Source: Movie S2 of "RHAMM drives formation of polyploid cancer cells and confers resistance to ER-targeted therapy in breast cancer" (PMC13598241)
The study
The authors work with MCF7 FulR cells, a human ER-positive breast cancer line made resistant to the drug fulvestrant. They ask whether RHAMM, a protein that binds hyaluronan and is also found at the spindle and centrosome, affects cell cycle progression, division and DNA content in these cells.

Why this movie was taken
It is one of a set of live recordings of control (shNC) and RHAMM-knockdown (shRHAMM) cells. This one shows MCF7 FulR shRHAMM cells. They carry the FUCCI cell cycle reporter, merged with phase contrast (grey): nuclei are red in G1 (mCherry-Cdt1), yellow at the G1/S transition, and green in S/G2/M (mVenus-Geminin). Single panel, with no clock, label or scale bar visible in the two frames checked. The companion Movie S1 was captured every 30 min; the same interval is likely here but is not stated.

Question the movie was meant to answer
How do RHAMM-knockdown cells move through the cell cycle, do they divide, and if so, how and into what?

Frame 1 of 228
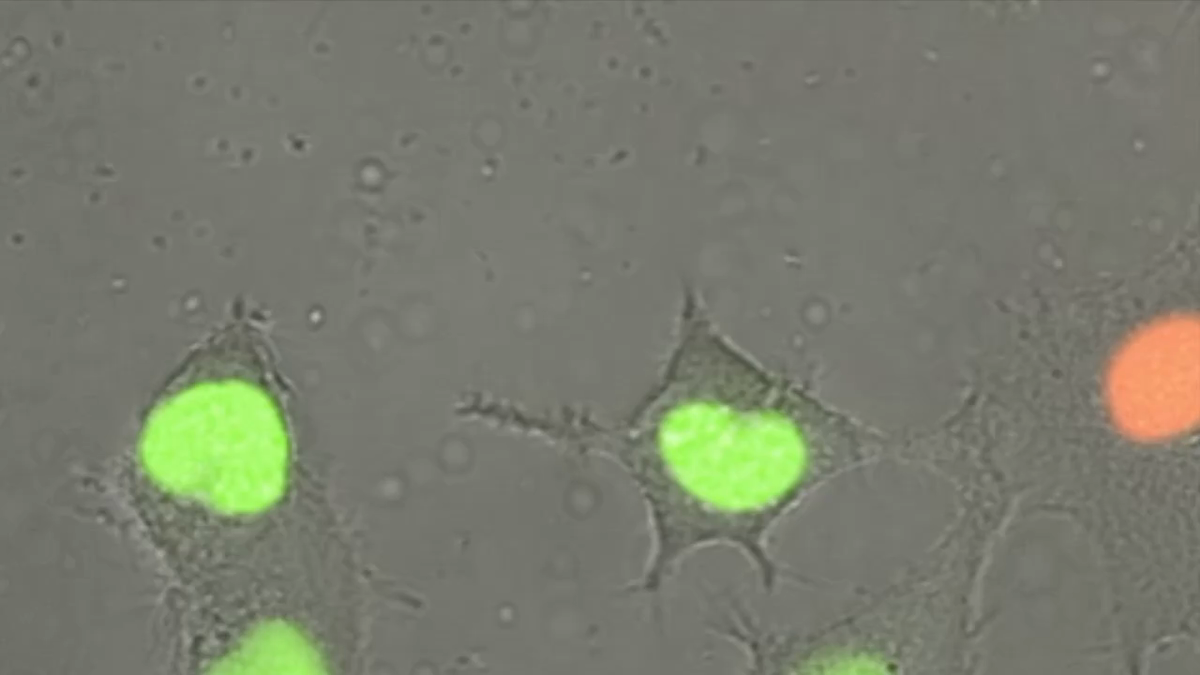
These are fulvestrant-resistant MCF7 cells depleted of RHAMM, each reporting its own cell cycle position through two proteins destroyed in alternation. In FUCCI cells generally, the SCF-Skp2 ligase removes the Cdt1 reporter once S phase begins, and APC/C removes the Geminin reporter from late mitosis through G1. In a normal cycle, the Geminin signal therefore builds through S and G2, the cell rounds up, the spindle separates the chromosomes, and two daughters re-enter G1 with Cdt1. RHAMM is known to sit at the spindle and centrosome, so its loss could delay mitotic entry, disturb segregation, or let a cell return to G1 undivided with doubled DNA. Following Geminin loss alongside cell shape can tell these outcomes apart.

At the start, most cells here have APC/C switched off: four nuclei, two of them cut by the field's edge, carry mVenus-Geminin, and one neighbour carries mCherry-Cdt1, so it is in G1. The Geminin-positive cells are flat and anchored by thin protrusions, with intact, smooth-edged nuclei, so they are in S or G2 rather than mitosis; the reporter cannot separate those two. Two of these nuclei are indented, perhaps a sign of earlier faulty division, though cancer nuclei are often lobed and one frame cannot show ploidy.

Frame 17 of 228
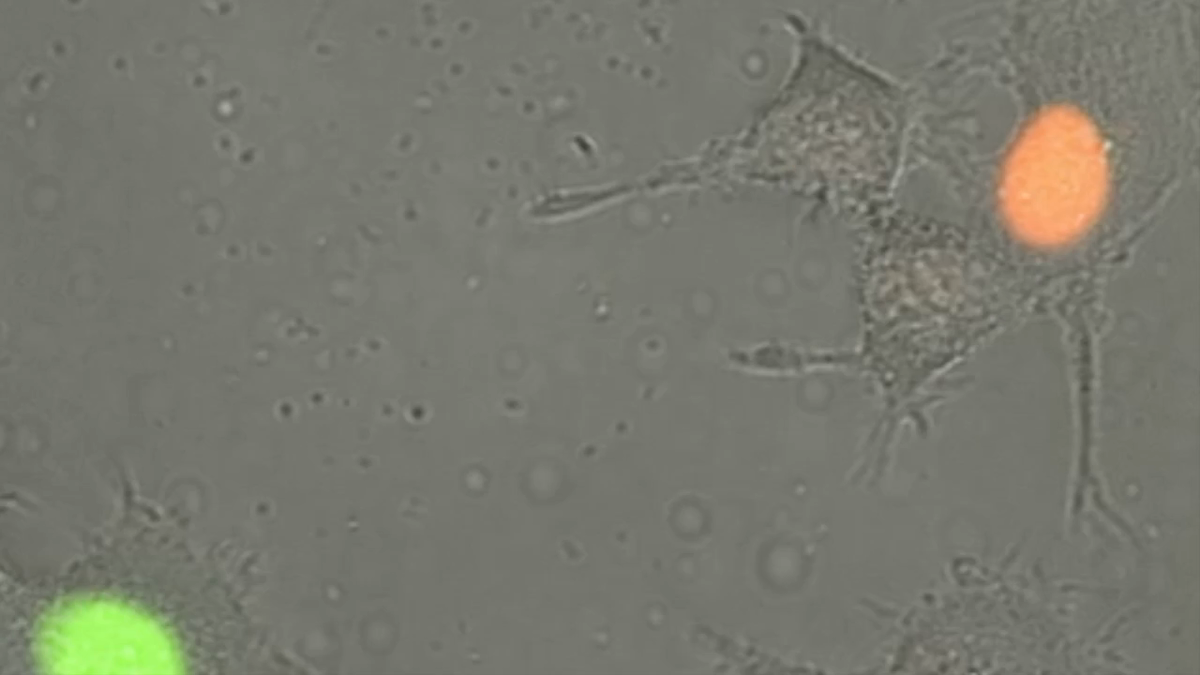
RHAMM depletion has not stopped this cell from dividing: the central cell, whose nucleus was indented, goes through a bipolar mitosis and leaves two daughters of similar size. The movie holds each image for about four frames, and this cell is round by the third distinct image, roughly an hour in if images are 30 min apart, so it was probably in late G2 at the start. Its Geminin then filled the rounded cell, as expected once the nuclear envelope breaks down. By the next image, when two round daughters appear, Geminin is gone from both, which fits APC/C switching on at anaphase and destroying it.

The daughters have since flattened and put out protrusions, and a faint Cdt1 signal is building in each, so both are entering G1. The lag probably reflects slow synthesis and maturation of the mCherry reporter. Their matched size argues against grossly failed cytokinesis, but neither equal chromosome segregation nor final abscission can be judged here.

The older neighbour keeps strong Cdt1, but a weak Geminin component is beginning to rise in its nucleus, so it is probably near the end of G1. The Geminin-positive cell still in view has not divided.

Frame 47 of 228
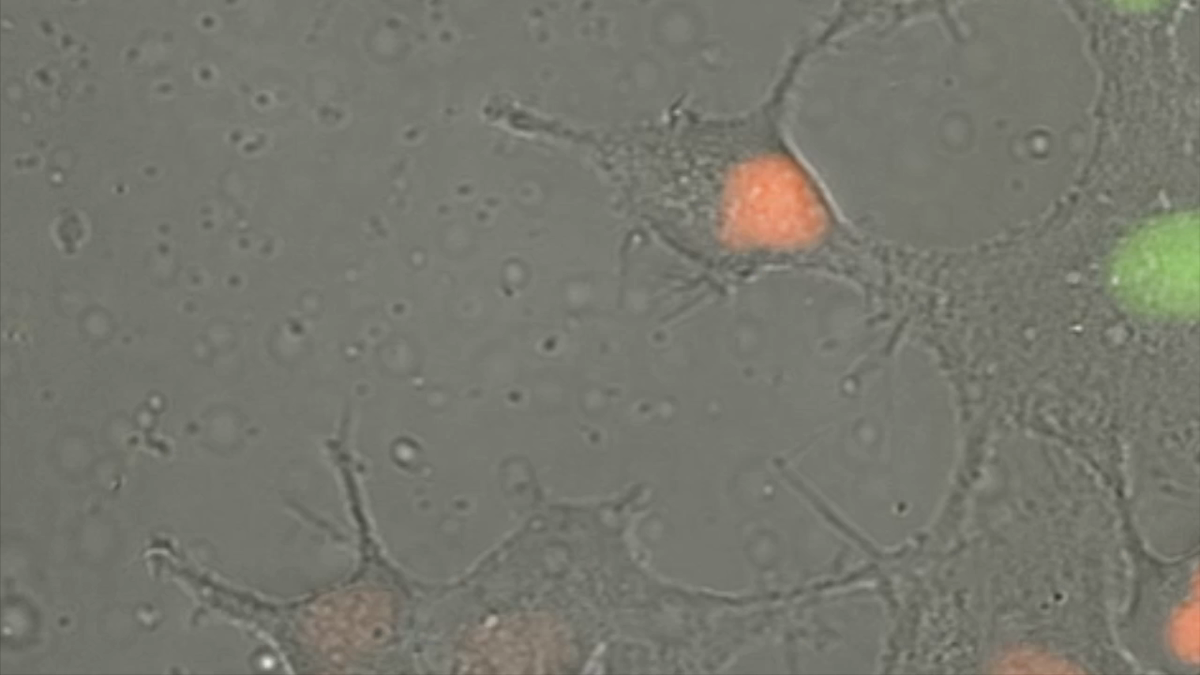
RHAMM-depleted cells are passing through both major transitions here: one enters S phase and a second completes mitosis. The older neighbour's Cdt1 fades while its Geminin appears. When a large, mainly Geminin-positive nucleus is next seen in the same broad, flat cell, the switch looks complete, though the nucleus left view in between. This fits APC/C-Cdh1 shutting off as SCF-Skp2 removes Cdt1.

The strongly Geminin-positive cell rounds up with Geminin filling its body, then shows at the field's edge as two joined, rounded caps without Geminin, as expected of a cell cleaving after APC/C activation. Two faintly Cdt1-positive nuclei later lie side by side there. That favours division into two G1 daughters, but much of it happened beyond the field's edge, so a single binucleate cell is not excluded.

The first pair of daughters keep accumulating Cdt1 without Geminin, so they stay in G1 as they move apart, now about 5 h after birth at 30 min per distinct image. The upper daughter's nucleus is lobed with a small bud for several images and is smoother by the end. A lobed shape can therefore follow an apparently even bipolar division, perhaps as the re-formed nucleus expands.

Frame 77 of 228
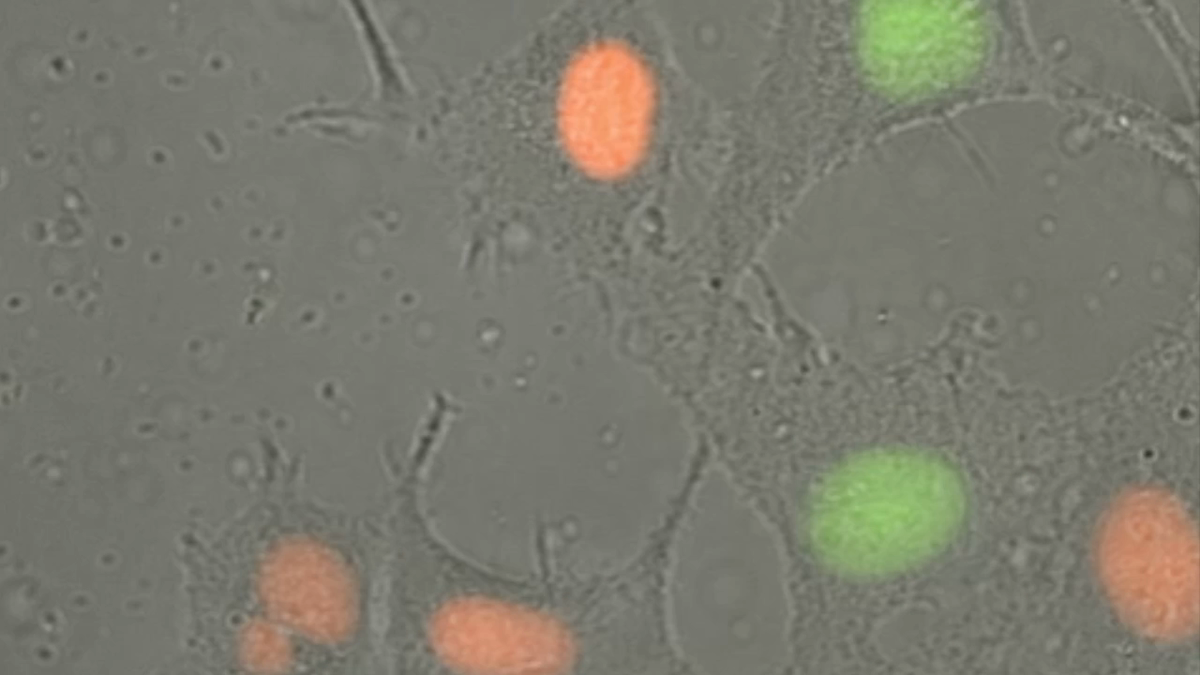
No cell divides or visibly switches phase over this interval; RHAMM-depleted cells instead dwell on either side of S-phase entry. The recent lower pair accumulates Cdt1 as G1 proceeds. A border now runs between them, so they are most likely two separate daughters, making the binucleate cell I left open unlikely.

One daughter, however, carries a small Cdt1-positive body beside its main nucleus. It persists over many frames and imports the reporter, so it is probably a micronucleus or a nearly pinched-off lobe. A lagging chromosome left by a faulty spindle could produce it, but that mitosis was largely out of view, and such nuclei are common in cancer lines. The upper daughter of the first division briefly shows a bud again and then becomes a smooth oval, so a lobe in early G1 need not last.

That upper daughter stays strongly Cdt1-positive, about 9 h after birth if distinct images are 30 min apart. Two Geminin-positive cells stay flat with large nuclei and do not round up through the roughly 4 h of this interval. Neither dwell is remarkable, and without controls neither could be blamed on RHAMM loss.

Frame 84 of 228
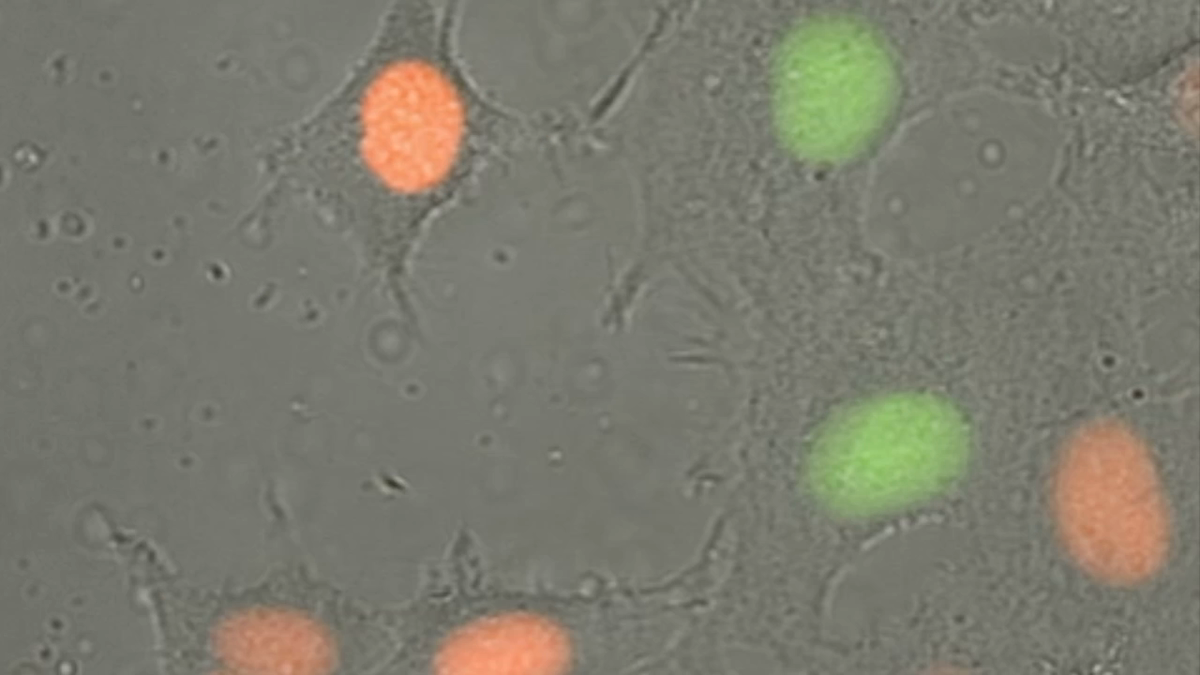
G1 in these RHAMM-depleted cells is not idle: the upper daughter of the first division detaches and migrates while its cycle position holds. It narrows from a broad, flat sheet, stays tethered to its neighbours by one long tail, then loses that tail and ends compact, with short pointed protrusions. This fits actomyosin contraction and adhesion release behind a moving cell. RHAMM promotes motility in other cells, so its knockdown has not abolished movement here, though speed cannot be judged without controls.

Its Cdt1 stays strong without Geminin, about 10 h after birth if distinct images are 30 min apart. The other Cdt1-positive cells also remain in G1, and both Geminin-positive cells stay flat with intact nuclei, so none shows S-phase or mitotic entry. The small Cdt1-positive body still accompanies its nucleus until that cell slips largely out of view.

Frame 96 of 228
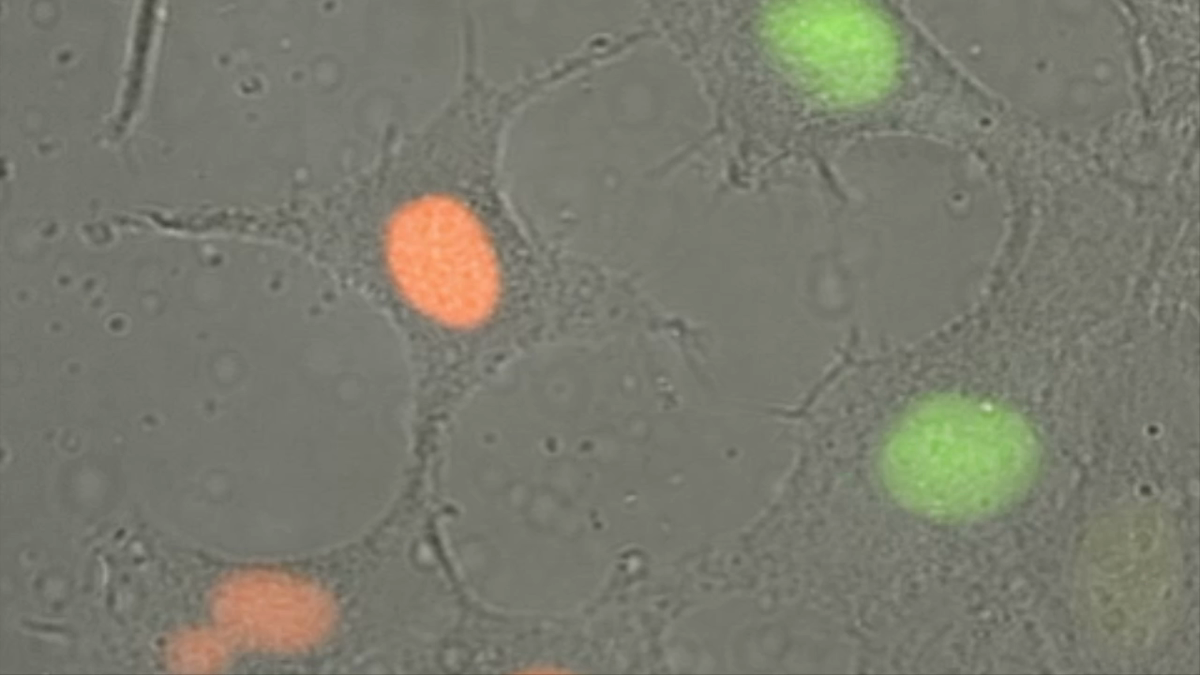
Another RHAMM-depleted cell crosses from G1 into S phase. Its nucleus, beside the lower Geminin-positive cell, is strongly Cdt1-positive at first, then drops to a faint mixed Cdt1 and Geminin signal over about three new images, perhaps 1-1.5 h if these are 30 min apart. Such a quick fall fits SCF-Skp2 destroying Cdt1 while APC/C-Cdh1 shuts off and Geminin starts to build. Focus loss is a poor explanation, since neighbouring nuclei stay bright and this one's signal also changes in composition.

The migrating daughter remains in G1. It re-spreads, extending a long process toward the cell with the small Cdt1-positive body, so it is regaining contact soon after detaching.

That body now lies against its main nucleus, as if joined by a narrow neck, and matches it in Cdt1 strength. Its envelope is therefore probably intact, and its size favours a nuclear lobe or large micronucleus. Both Geminin-positive cells remain in S/G2, unrounded.

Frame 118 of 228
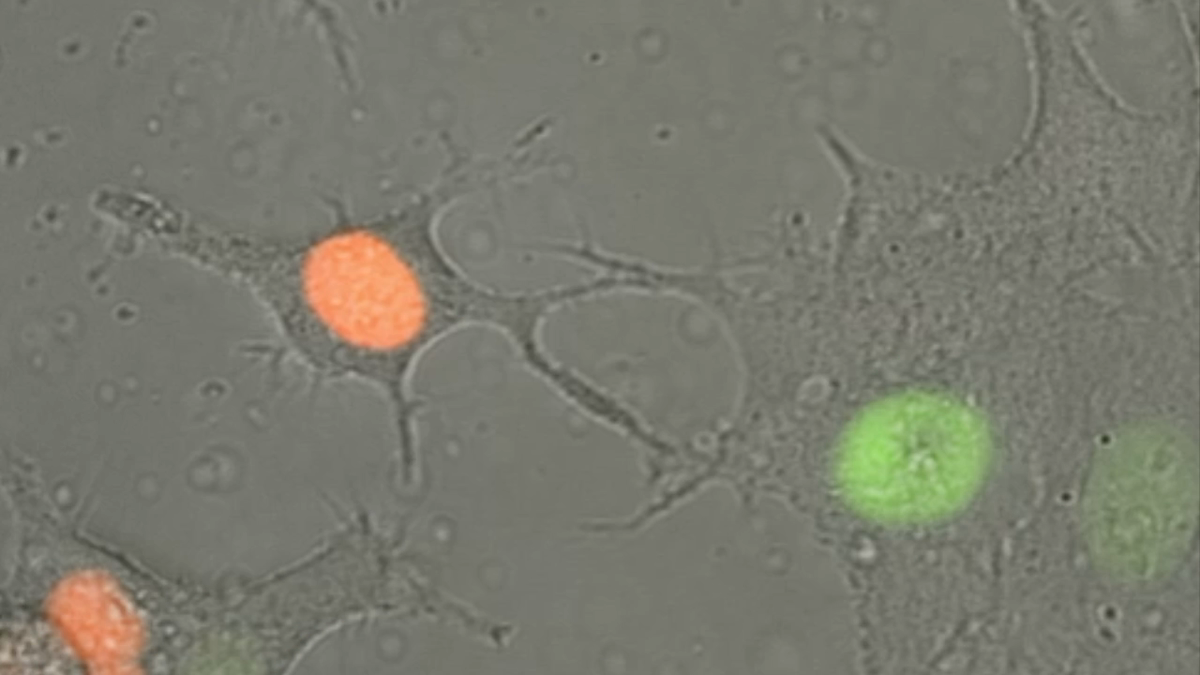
RHAMM depletion still permits bipolar division: the upper Geminin-positive cell, in S/G2 for at least 8 h since it came into view if distinct images are 30 min apart, now completes mitosis. It draws in, rounds up as Geminin spreads through its body, then splits into two similarly sized round daughters that have lost Geminin, as expected from APC/C activity at anaphase. The daughters flatten quickly. Neither shows clear Cdt1 yet, like the lag after the first division, so their nuclei cannot be counted, and later fusion or failed abscission is not excluded.

The cell that had a faint mixed signal becomes Geminin-positive, supporting its S-phase entry. Beside the lobed nucleus, a faint mixed nucleus is followed by a faint Geminin-positive one, probably another G1/S crossing, though cells leaving view make its identity uncertain. On the lobed cell's other side, a round, granular cell with a trace of Cdt1 comes into view.

The lobe stays attached as its cell moves, favouring a nuclear lobe over a free micronucleus. The migrating daughter remains in G1, remodelling its protrusions. The lower Geminin-positive cell stays flat; its newly mottled nucleus could reflect early chromatin condensation or overlying granules.

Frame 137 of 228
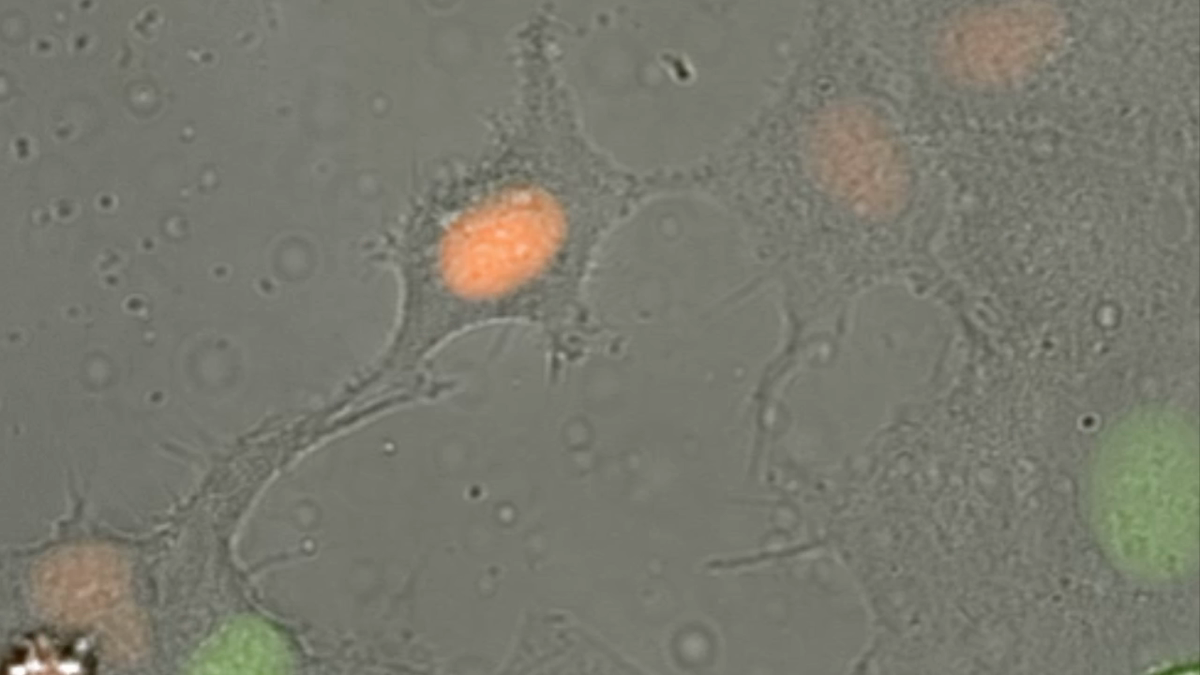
Another RHAMM-depleted cell divides: the lower Geminin-positive cell retracts, rounds up as Geminin spreads through its body, and splits into two similarly sized round daughters without Geminin, as expected once APC/C is active. This timing strengthens the idea that its mottled nucleus was starting to condense chromatin. This is very probably the older neighbour that switched to Geminin early on, so its passage from S-phase entry to division took about 12-13 h at 30 min per distinct image, with no sign of arrest. The daughters have since flattened, with no clear Cdt1 yet.

The previous division can now be judged better: two faintly Cdt1-positive nuclei of similar size have appeared and move apart, supporting two G1 daughters, though equal DNA content is unproven.

The lobed nucleus and its lobe lose Cdt1 together, mostly within the last few frames. It is probably nearing S phase, so its shape seems not to block progression, but clear Geminin is still missing. Its neighbour and the right-hand cell gain Geminin, supporting their S-phase entry. The migrating daughter stays in G1 and broadens its contact with the cells below.

Beside the lobed cell, a round, granular cell becomes dark and irregular, possibly dying.

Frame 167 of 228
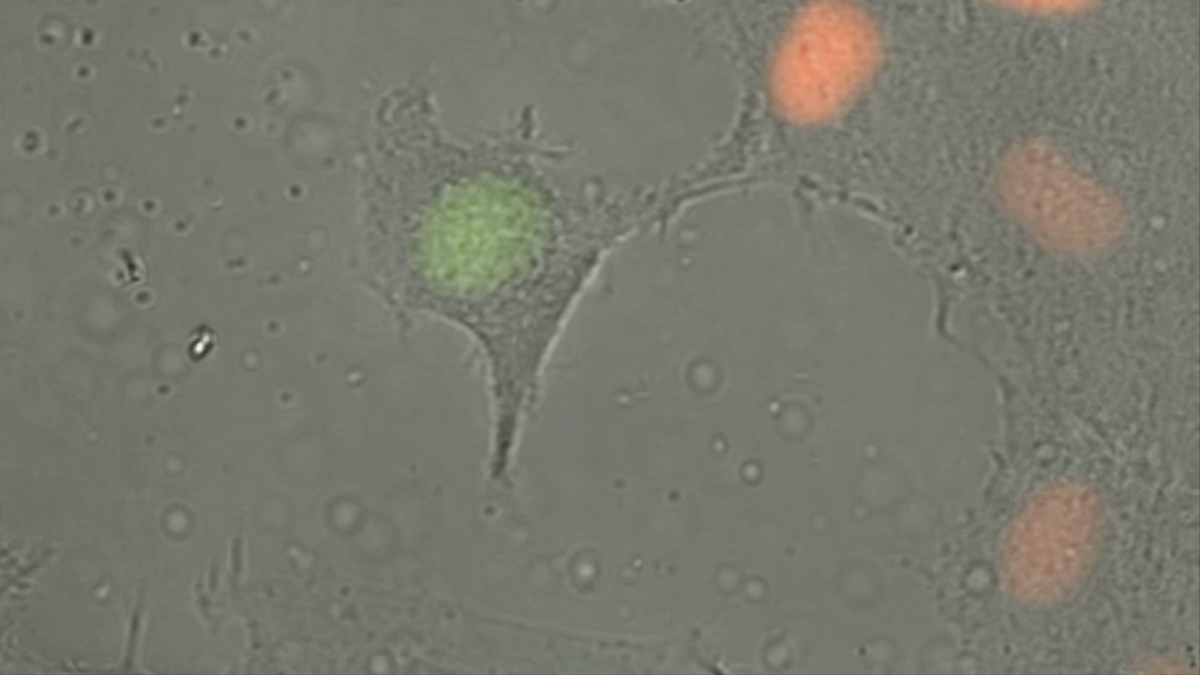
RHAMM-depleted cells can divide and then commit to another round of DNA replication: the migrating daughter of the first division now enters S phase. Its strong Cdt1 falls through a dim mixed stage to Geminin alone within the first half of this interval, and Geminin then persists and strengthens. This fits APC/C-Cdh1 shutting off while SCF-Skp2 clears Cdt1. Its G1 was long relative to this switch, but not a permanent arrest. It keeps moving throughout, drawing out and then shortening a trailing process while holding contact with the cells above.

The most recent division can now be judged: two faint Cdt1-positive nuclei of similar size emerge and end well apart, supporting two separate G1 daughters. The previous pair accumulates more Cdt1.

The lobed nucleus passes through a faint mixed signal, and a Geminin-positive nucleus then appears beside its neighbour at the field's edge. It probably entered S phase, but it leaves view before its lobe or eventual mitosis can be followed.

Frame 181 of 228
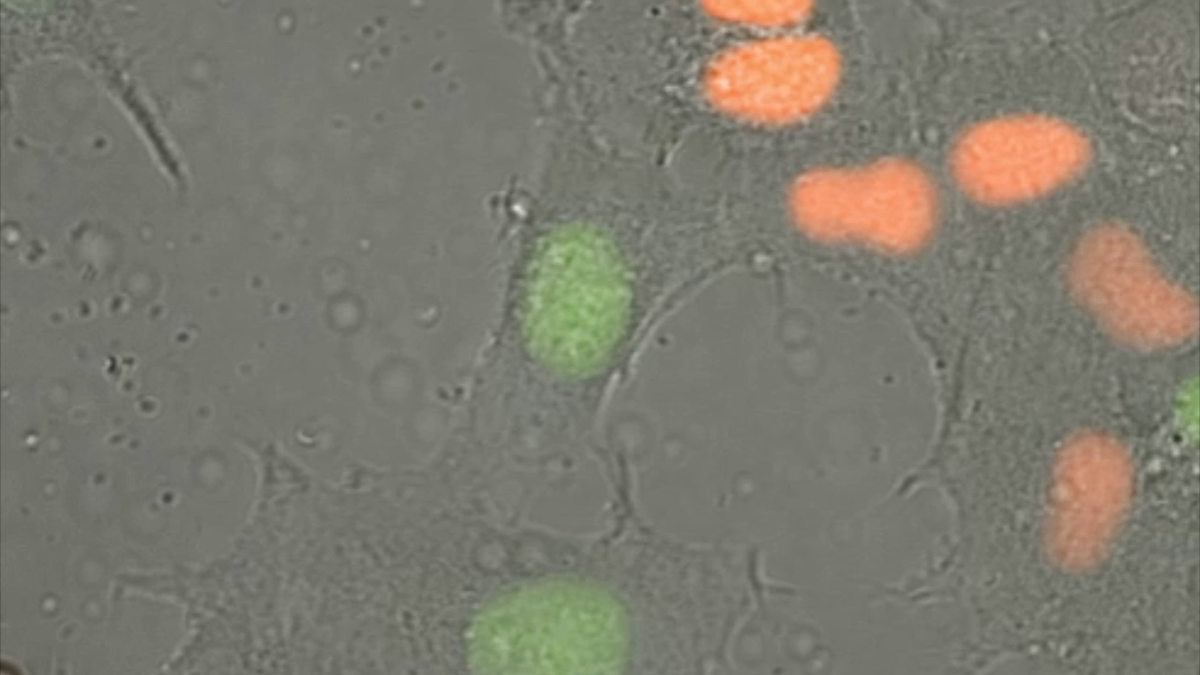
RHAMM-depleted cells remain in interphase here, with no rounding, division or clear phase switch in any cell that can be followed. The migrating daughter holds its Geminin, so it has stayed in S/G2 since its switch. It also keeps moving: it retracts its trailing process, spreads into a polygon, then lengthens and meets the broad cell below, which reaches toward it. That cell is also Geminin-positive. Its nucleus is larger, which may mean a later stage, flatter spreading or more DNA; FUCCI cannot tell which.

The upper Cdt1-positive nucleus, probably a daughter of the second-latest division, changes from a smooth oval to a waisted, dumbbell shape while still in G1. Cytoskeletal forces or crowding could bend it, although rotation or a fold may contribute. This weakens my early suggestion that indented nuclei imply faulty mitosis, because a nucleus can acquire that shape between divisions.

The latest daughters slowly gain Cdt1, as expected in G1.

